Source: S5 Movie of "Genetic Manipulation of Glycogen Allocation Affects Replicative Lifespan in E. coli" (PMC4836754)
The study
The authors follow single bacteria over many divisions and test how a mutation in the carbon storage regulator gene csrA bears on ageing. A cell's age is the age, in divisions, of its older pole. The csrA::Tn5 allele is a partial loss of function, already known to raise glycogen production.

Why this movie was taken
To follow the chromosome in csrA mutant cells as their poles age. Cells carry a plasmid with IPTG-inducible Hns-GFP (green); Hns binds AT-rich DNA, so the signal is used as a marker of chromosome location. The grey image shows cells and device. Seven vertical microfluidic channels, about 1.2 µm wide, are seen side by side; the authors follow cells at or near the channel bottoms as the old-pole individuals. Cells grow in LB at 30°C. Frames are 10 min apart; the printed clock (hh:mm:ss) runs from 00:00:00 to 14:50:00. Scale bar 3 µm.

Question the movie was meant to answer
Where is the Hns-GFP signal within cells, and how is it distributed between the two cells at successive divisions?

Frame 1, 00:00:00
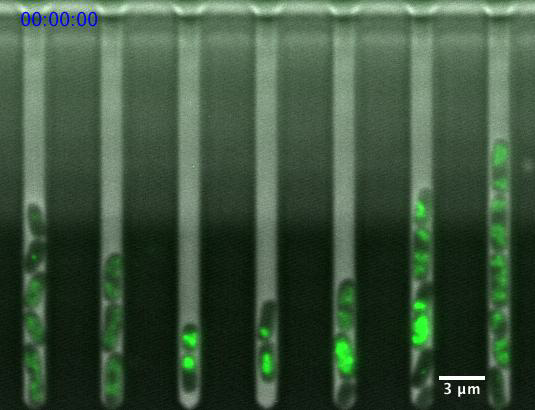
Each channel holds a line of *E. coli*, closed off at the bottom and open to flowing LB at the top. When a rod divides at midcell, each daughter gets one new pole from the septum and one older, inherited pole. The cell lodged at the closed end therefore keeps its old pole division after division, while its sisters are pushed toward the exit. CsrA is an RNA-binding protein that normally represses glycogen synthesis, so these partial-loss mutants probably carry extra glycogen, which is unlabelled here. Hns-GFP binds the nucleoid, and the movie asks whether the chromosome stays central and is shared evenly as poles age.

At the start the population is already heterogeneous. In the two leftmost channels, Hns-GFP is mostly dim and spread in lobes along the cells, as expected for nucleoids filling much of the cytoplasm. The third channel instead holds two short cells already pinched apart, each with one compact body; the deeper one leaves its closed-end-facing end dark. In the fifth and sixth channels, intensely labelled cells lie above nearly dark ones. Unequal plasmid copy number or induction could explain this, as could unequal inheritance; dark need not mean DNA-free. Excess Hns can itself compact DNA. One frame cannot reveal pole ages or partitioning.

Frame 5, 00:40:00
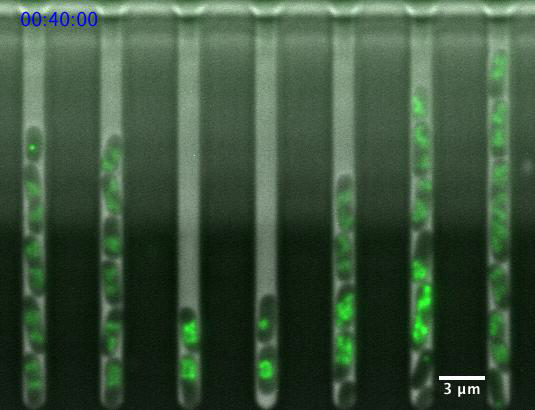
Growth is now sorting the cells into active and nearly idle ones. In the two leftmost channels, cells with modest Hns-GFP elongate and divide, and their daughters carry similarly dim nucleoids, as expected when replicated chromosomes are pulled apart before the septum closes. The intensely labelled cell of the fifth channel also grows: its mass loosens into two comparable bodies, and by now a septum has parted them, so this division shares the Hns-bound DNA fairly evenly. In the sixth channel the large bright mass stretches into two lobes, while the cell beyond it keeps its exit-facing half dark. Both bright cells dim as they spread, probably by dilution with growth, though bleaching could add to it.

The dark cells at the closed ends of the fifth, sixth and seventh channels barely lengthen, so they are probably arrested or dying rather than merely plasmid-poor. The first channel's cell with a single sharp focus hardly grows either; that focus could be condensed DNA or aggregated Hns.

In the third channel both cells' nucleoids enlarge slowly, yet the deeper cell's closed-end pole stays dark, so its nucleoid remains excluded there, perhaps by glycogen or aggregated protein.

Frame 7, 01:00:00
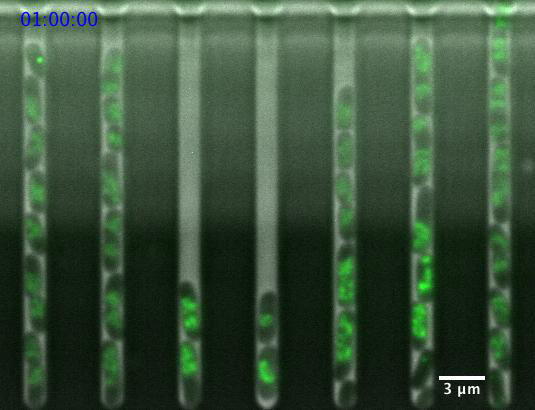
Fast-growing cells now fill their channels and push older sisters out: the first two files lengthen by about a third in twenty minutes, and their modestly labelled nucleoids are still shared about evenly. The clearest asymmetry lies within cells. In the third channel the two cells each hold their signal toward the shared septal side and leave the outer pole dark. The bright sister cells in the fifth channel show the same arrangement, so two similarly labelled siblings can each exclude DNA from the inherited pole. The deep pole is not static: beside the fifth channel's closed-end cell the dark zone has lengthened from about 0.3 µm at the start to about 1 µm. Glycogen or aggregates could occupy that space, but neither is labelled.

In the sixth channel, the bright mass is now parted between two cells, one of them short with patchy, condensed signal. The cell beyond them keeps half its length dark while growing. The dark closed-end cells of the fifth to seventh channels remain stalled. The single-focus cell is only carried along; its focus shifts to the cell edge, which fits a mobile aggregate slightly better than a nucleoid.

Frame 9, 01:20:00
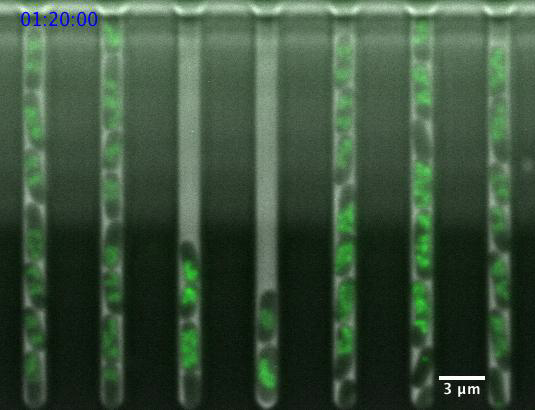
The brightest, slowest cells are now visibly growing, and their Hns-GFP bodies divide lengthwise into similar shares. In the fifth channel, each bright sister's mass resolves into two well-spaced bodies of comparable, dimmer signal, as expected when replicated chromosomes segregate. Yet the inherited poles stay empty: the uppermost body leaves the pole toward the exit dark, and at the deep end the dark zone has lengthened to about 1.4 µm. An excluded region that grows fits material accumulating at the old pole better than a fixed plug. The sixth channel's patchy cell has lengthened and its clumps have spread into a row, so it was delayed rather than arrested.

In the third channel the exit-side cell elongates and its two bodies move apart. The deeper cell's body expands but never enters the dark closed-end region, and the outline now narrows at that boundary, so a septum is probably forming between the nucleoid and its dark old pole.

The fourth channel's two cells stay nearly idle, though the upper one's signal becomes more diffuse. The single-focus cell has left the first channel, so its fate is unknown.

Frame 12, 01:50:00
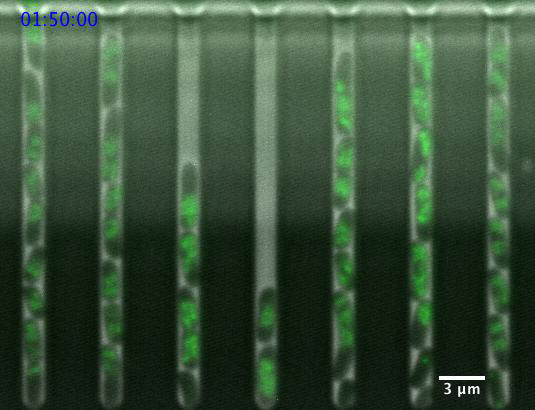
The third channel's deeper cell completes a strikingly unequal division. Its dark closed-end part, already narrowing off at 01:20, has become a compartment of its own about 2 µm long and lacks visible Hns-GFP, whereas the labelled sister keeps the nucleoid, elongates and resolves it into two similar bodies. The old-pole daughter then barely grows. The septum closed beyond the nucleoid rather than between two nucleoids, leaving a nucleoid-poor end perhaps packed with glycogen, though absent signal does not prove absent DNA.

Higher in that file, two bodies have entered separate daughters with comparable signal, each keeping a dark outer pole. The closed ends of the first and second files, and the deep ends of the labelled cells in the fifth to seventh, are now dark too and are lengthening, so even sharing among exit-side cells does not describe the deepest ones.

In the sixth channel, the patchy cell lengthens and divides; the upper daughter's signal hugs one side, as if something displaced its nucleoid. The fourth channel's cells grow slowly, the lower one's nucleoid spreading.

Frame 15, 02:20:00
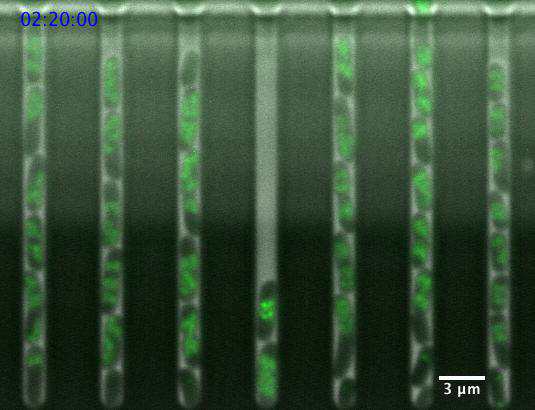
Unequal division at the closed end is spreading from file to file. In the second channel the deepest cell's dark end grew, then was walled off at about 02:00-02:10 as a separate compartment with almost no Hns-GFP; in the sixth the deepest labelled cell is pinching off a dark end about 2.4 µm long in the same way. The fifth and first channels show the stage before, with dark zones still lengthening inside labelled cells. Accumulating glycogen or aggregates could exclude DNA there, but neither is labelled.

Away from the closed end, labelled siblings still share evenly. The third channel's cells are in rapid growth, lengthening their file by nearly half in thirty minutes while its dark closed-end compartment keeps its size, and its lower nucleoid pair has been parted into two daughters with similar Hns-GFP. The uppermost cell's dark exit-facing pole stays about as long as the labelled part elongates, and now seems to pinch off, perhaps shedding a DNA-free end, so dark poles are not peculiar to the closed end.

In the fourth channel, the upper cell's diffuse signal gathers into bright midcell clumps with both poles dark. It grows only slowly, so nucleoid compaction, perhaps with new Hns-GFP, fits better than segregation.

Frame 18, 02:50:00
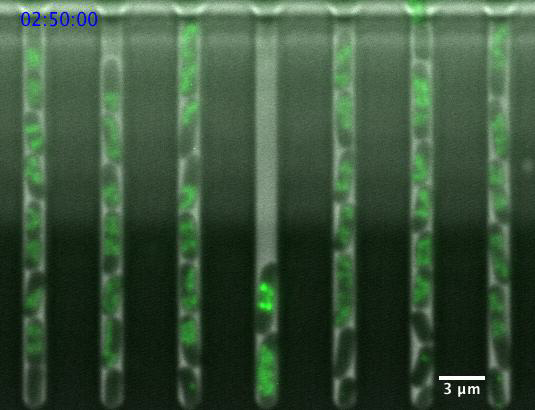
More old-pole daughters are being cut off without a visible nucleoid. Since the last view, the sixth, fifth and first channels have each completed such a division: the deepest labelled cell's dark end, about 2.4 µm long in the sixth and 3.2 µm in the fifth, is now a separate cell, while the signal passes to the sister nearer the exit.

Elsewhere a DNA-excluding pole makes siblings unlike more mildly. In the second channel, a growing cell with a dark exit-facing pole divides: the daughter keeping that pole confines its Hns-GFP to the septal half, while its sister, formed from the rest, is filled more fully. Both receive signal, so there the clear difference is in nucleoid placement. The third channel starts a new round beside its closed-end compartment, where the next labelled cell already has a dark deep end.

The detached closed-end compartments barely grow. The third channel's now shows a faint focus, too weak to tell residual DNA from aggregated Hns.

In the fourth channel, both cells are lengthening slowly. The upper cell's clumps brighten, rearrange and spread into two clusters, both poles still dark. Delayed recovery with new Hns-GFP and early nucleoid separation now fits better than compaction, though clustering of excess Hns remains possible.

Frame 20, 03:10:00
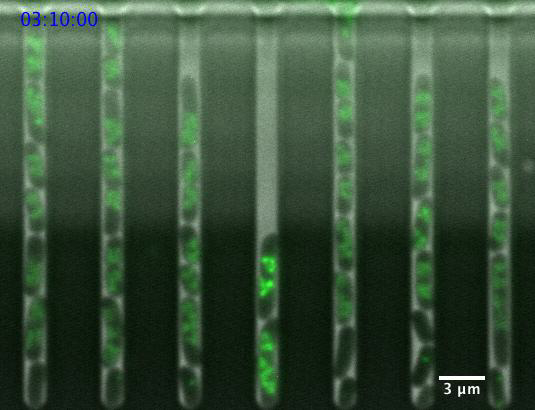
The fourth channel's slow cells are now clearly recovering. Each lengthens by about a fifth in twenty minutes, and the lower one brightens as it grows, so new Hns-GFP is probably outpacing dilution. In the upper cell, the tight midcell clumps open into a beaded outline and then two clusters. Both dark poles keep their length, so the added length lies mostly in the labelled middle. This strengthens the case for early nucleoid separation, with no septum visible yet. The lower cell's smoother signal also becomes clumped, so this texture may accompany recovery or Hns excess rather than mark one damaged cell.

Beside the closed ends, by contrast, the dark ends of labelled cells lengthen. In the third channel the excluded zone has gone from about 0.5 µm at 02:00 to about 1.5 µm, and in the seventh from about 1.2 to above 2 µm, both still inside growing cells, so new space at the oldest pole is not being filled by the nucleoid. Nearer the exit in the third channel, a cell constricts between two similarly labelled nucleoids, its exit-side pole still dark. The dark closed-end compartments already cut off remain nearly unchanged, as expected of arrested cells.

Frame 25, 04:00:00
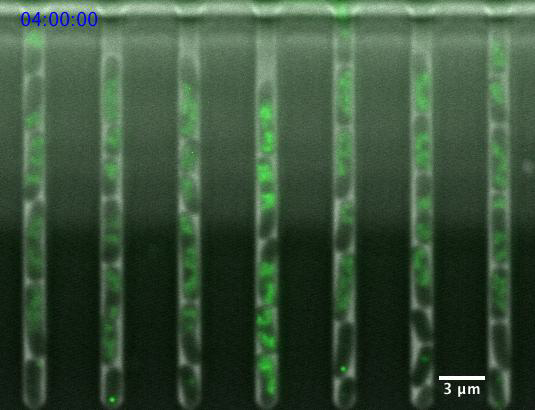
The fourth channel's cells have completed their recovery and rejoined the cycle, nearly doubling their file's length in fifty minutes. The upper cell's two Hns-GFP clusters enter separate daughters in near-equal amounts, roughly 47:53, then each begins splitting again, which confirms nucleoid separation rather than mere clumping of excess Hns. Each daughter keeps one of the mother's dark poles outside its nucleoid, so this division shares both signal and obstruction about evenly. The lower cell likewise resolves into several comparable bodies, its pole away from the closed end still dark. Signal dims as they grow, probably by dilution.

The seventh channel's deepest labelled cell does the opposite, walling off a dark deep end about 3 µm long. Every channel except the recovering fourth has now shed at least one dark old-pole daughter.

Nearly idle dark cells gain sharp foci: one brightens at the second channel's closed pole, another at the closed-end side of a fifth-channel cell. These compact spots fit Hns aggregates better than nucleoids, though condensed DNA remains possible. New synthesis or gathering of diffuse protein could build them, so stalled growth need not mean death.

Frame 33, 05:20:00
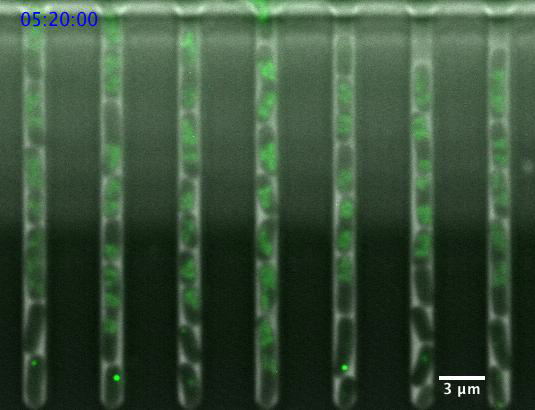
A second round of unequal divisions is under way while the rest of each file keeps cycling. In the first channel, a cell whose closed-end-facing part excluded Hns-GFP divides and leaves that part as a nearly dark, slow-growing daughter about 3.5 µm long, making two such cells in a row. The third channel does the same at about 04:20 and the sixth at about 05:20. Hns-GFP is therefore shared very unequally at these divisions, although siblings nearer the exit still receive similar amounts.

The fourth channel's recovered lineage divides fast enough to push cells out and dims markedly, consistent with dilution outrunning synthesis. At its closed end a dark zone has now appeared and lengthens as the nucleoid sits farther from the old pole, just as it did in the other channels; material may be accumulating there, perhaps glycogen.

Idle dark cells keep building compact foci: the first channel's gains one, and the second channel's brightens while drifting off the closed pole. That mobility, in cells barely growing, favours aggregated Hns over a nucleoid, without proving it.

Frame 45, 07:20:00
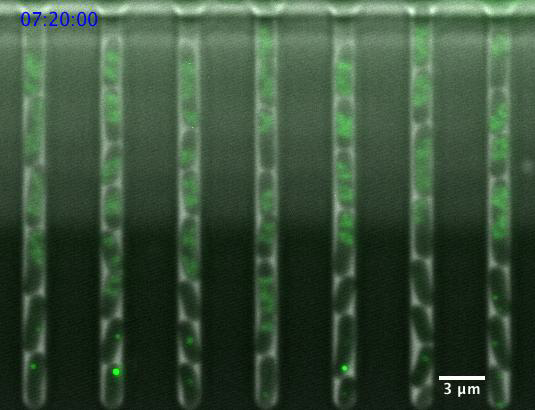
Dark, slow siblings are now piling up from the closed ends outward. In the second, third, fourth, fifth and seventh channels, the deepest labelled cell lengthens, keeps its nucleoid toward the exit and divides, leaving a daughter almost without Hns-GFP. The fourth channel matters most: its recovered lineage first fed a longer dark zone at the old pole, then walled it off at about 06:00-06:20. Active growth therefore did not prevent the asymmetry. Once one dark cell stops, the pole facing it starts young and ages in its turn; the next growing cells in the fifth to seventh channels already have dark deep ends. The inner limit of labelled nucleoids thus retreats toward the exit at roughly 1 µm per hour in most channels. This fits material building up at inherited poles, perhaps glycogen, though poorer nutrition deep in the channel could contribute.

Siblings nearer the exit still share signal fairly evenly. Small foci appear in more idle cells, and the second channel's bright one wanders to and fro, as a loose Hns aggregate might, whereas the fifth's stays put. Most dark cells lengthen only slowly.

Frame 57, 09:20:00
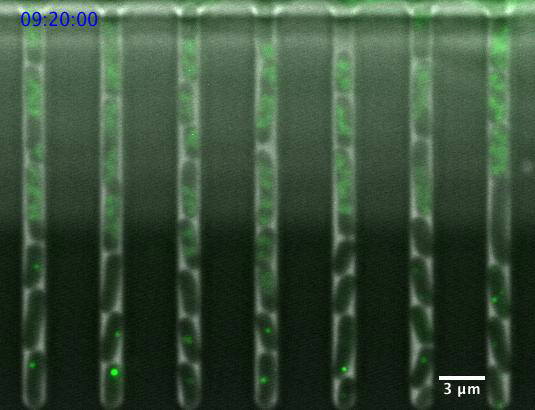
The backlog of dark siblings has grown by another tier: in the first, second, fourth, fifth and sixth channels, the deepest labelled cell has walled off its Hns-GFP-poor end, while cells nearer the exit keep dividing with comparable signal. Dark cells formed earlier still lengthen a little, the first channel's second one from about 3.5 to 5 µm in four hours, against a doubling in about an hour among labelled cells. Growth therefore slows mainly after separation.

The seventh channel shows the preceding phase most clearly. Its deepest labelled cell's dark end roughly triples in length over two hours, from under 2 to nearly 6 µm, with an abrupt boundary but no visible septum between it and the nucleoid. The dark end therefore probably still shares a cytoplasm with a nucleoid, which could sustain its growth while accumulating material, perhaps glycogen, enlarges the excluded zone.

Foci appear only after cells darken and slow: the first channel's newest dark cell gains one, and two sharpen in the fourth. Diffuse Hns-GFP probably gathers into aggregates, although condensed DNA remains possible. The fifth channel's focus instead weakens, through bleaching or disassembly.

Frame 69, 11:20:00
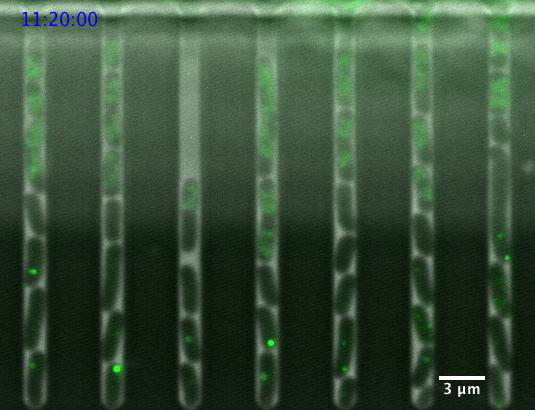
The asymmetric divisions continue, but not uniformly. The first, second, fourth and fifth channels each add another dark sibling, while cells nearer the exit still share signal fairly evenly. The sixth adds none: its deepest labelled cells keep dividing with Hns-GFP reaching almost to the deep pole for about three hours, and only now does a dark end reappear. A position deep in the channel does not by itself expel the nucleoid, as expected if a newly made pole must first age.

In the third channel the file thins to one growing cell. Its deepest cell divides at about 10:50 and the upper cells are gone by 11:20. The remaining one carries signal only in its exit-side half, yet it has lengthened by about a quarter since 11:00, mostly in that labelled half, so the lineage is still proliferating.

The seventh's dark end separates at about 10:00-10:10 as a cell about 7 µm long and has since lengthened only slowly. Foci then appear near its deeper end, again after slowing. Elsewhere the fourth channel's focus moves across its cell and brightens, while others fade or become patchy. Such turnover fits reversible Hns aggregation better than fixed nucleoids, though bleaching and focus drift could contribute.

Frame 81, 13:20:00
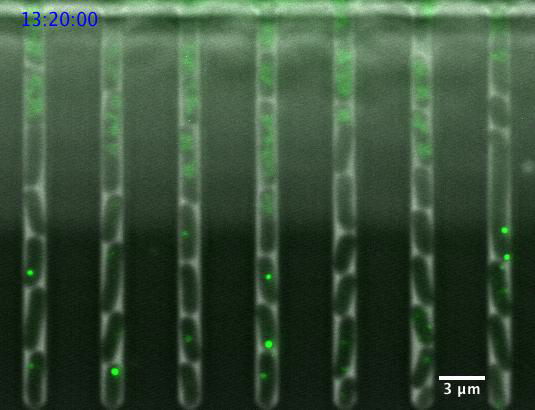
The third channel's last small labelled cell has rebuilt its file. It grows toward the exit, fills the channel by about 12:40 and yields a row of labelled nucleoids with roughly similar shares. The dark half it left behind became a separate compartment at about 11:50 and has hardly lengthened, and the deepest labelled cell already has another dark end. Proliferative capacity thus follows the nucleoid-containing side, and the asymmetry starts again.

The first, second, fourth and sixth channels gain similar dark zones beside their older dark siblings, the sixth's already walled off, as does the fifth, though its latest may still be joined to a labelled end. The seventh now looks most depleted: short dark cells have pushed its label almost to the exit.

Foci keep building in stalled cells. The seventh's pair brightens, the fourth's newer dark cell gains one around 12:20, and the third's newest gains a faint one. Brightening without growth fits Hns aggregating, perhaps fed by residual synthesis, better than segregating nucleoids.

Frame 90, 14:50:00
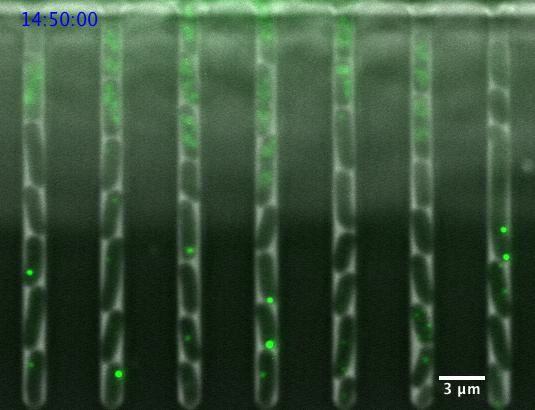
The labelled cells set aside one last tier of dark siblings. In the first to fifth channels, the deepest ones wall off an end almost free of Hns-GFP, and these compartments then lengthen little. In the fourth, the small labelled daughter quickly elongates and resolves its nucleoid into two similar bodies: one division shares signal very unevenly, but the next nucleoid separation is near-even.

Two files stop. The seventh channel's last labelled cell near the exit has gone by about 14:20, leaving only dark cells that barely grow, so this file has probably lost its proliferating lineage. In the first, the single labelled cell left after its division at about 13:30 stays the same length for the last hour, its signal drawn into one diffuse patch. It kept the Hns-GFP yet stopped, so retaining label does not guarantee growth; arrest is likely, although a blockage at the exit cannot be excluded.

Foci still move within stalled cells. The third's brightens and shifts about 1 µm, and the fourth's wanders to and fro, as mobile Hns aggregates might. Overall, Hns-GFP usually stays with the exit-side daughter, and growth usually follows it. Glycogen remains a plausible cause of the exclusion, but this movie does not label it.

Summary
*E. coli* divides at midcell, so each daughter inherits one old pole and gains one new one; the closed end of each channel retains the oldest pole. In these csrA mutants, the inherited poles often exclude Hns-GFP. At 00:00 some closed-end cells were already dark and barely grew, while labelled cells elongated, separated their nucleoids and pushed sisters out. At the closed ends, dark zones lengthened inside labelled cells and were then cut off as dark daughters: at about 01:30 in the third channel, 02:00-02:50 in the second, sixth, fifth and first, and 04:00 in the seventh. The fourth channel's bright, slow cells recovered by 03:10 and divided by 04:00, yet that lineage walled off a dark cell at about 06:00-06:20. Repetition stacked dark siblings, which grew little after separation, so the inner limit of labelled nucleoids retreated toward the exit at about 0.9-1.7 µm per hour. Exit-side siblings renewed the file, as in the third channel by 13:20. The seventh channel lost its labelled cells by about 14:20, and the first's last labelled cell stopped growing at about 13:40.

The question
The movie answers this partly: clearly for Hns-GFP, less so for DNA. In growing cells near the exit, signal forms nucleoid-like bodies shared about evenly (roughly 47:53 in one fourth-channel division before 04:00), although dark poles may displace them. In the deepest dividing cells, signal shifts away from the old pole and nearly all of it goes to the exit-side daughter, from 01:30 to the end. The sixth channel's deepest cells were an exception, sharing label for about three hours after 08:00. Darkness does not prove DNA loss: plasmid loss, low expression or bleaching could contribute, and glycogen condensates also partly exclude free GFP in vitro (PMC12706056). The study's companion movies help with cause. In csrA cells carrying GlgA-GFP, which colocalizes with glycogen, the stalled stack at the closed end fills with signal and extends outward at a similar pace. In wild type the GlgA-GFP zone extends only about 0.1-0.5 µm per hour, and neighbouring cells keep dividing. This supports glycogen and csrA dependence over poor nutrition alone. Glycogen condensates at old poles were found to push nucleoids toward the new pole in wild-type cells nearing stationary phase (PMC12706056). Without a DNA stain or a wild-type Hns-GFP movie, chromosome loss remains untested here.

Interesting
1. Stalled dark cells gain compact foci that brighten or move (second channel, 09:20; fourth, 14:50). Hns-GFP probably aggregates, perhaps fed by residual synthesis; condensed DNA or plasmid is possible. Confidence is moderate. Test with a DNA stain, a plasmid label, an aggregate marker such as IbpA, and photobleaching recovery.

2. The seventh channel's dark end roughly tripled between 07:20 and 09:20, apparently while still joined to a nucleoid-containing end. It separated at about 10:10 as a 7 µm cell, then lengthened by only about a quarter by the end. Growth may therefore depend on sharing a cytoplasm with a nucleoid. The lengths are fairly certain; the cause is not. Test with a DNA stain, a septum label and transcription inhibition.

3. The fourth channel's bright cells lengthened by only about half in over two hours, while neighbouring files lengthened by a third in twenty minutes, then recovered as their clumped signal separated. Excess Hns may delay the cycle reversibly, though prior damage or starvation could too. Confidence is low, with two cells. Test by titrating IPTG and comparing lag times with a different nucleoid marker.

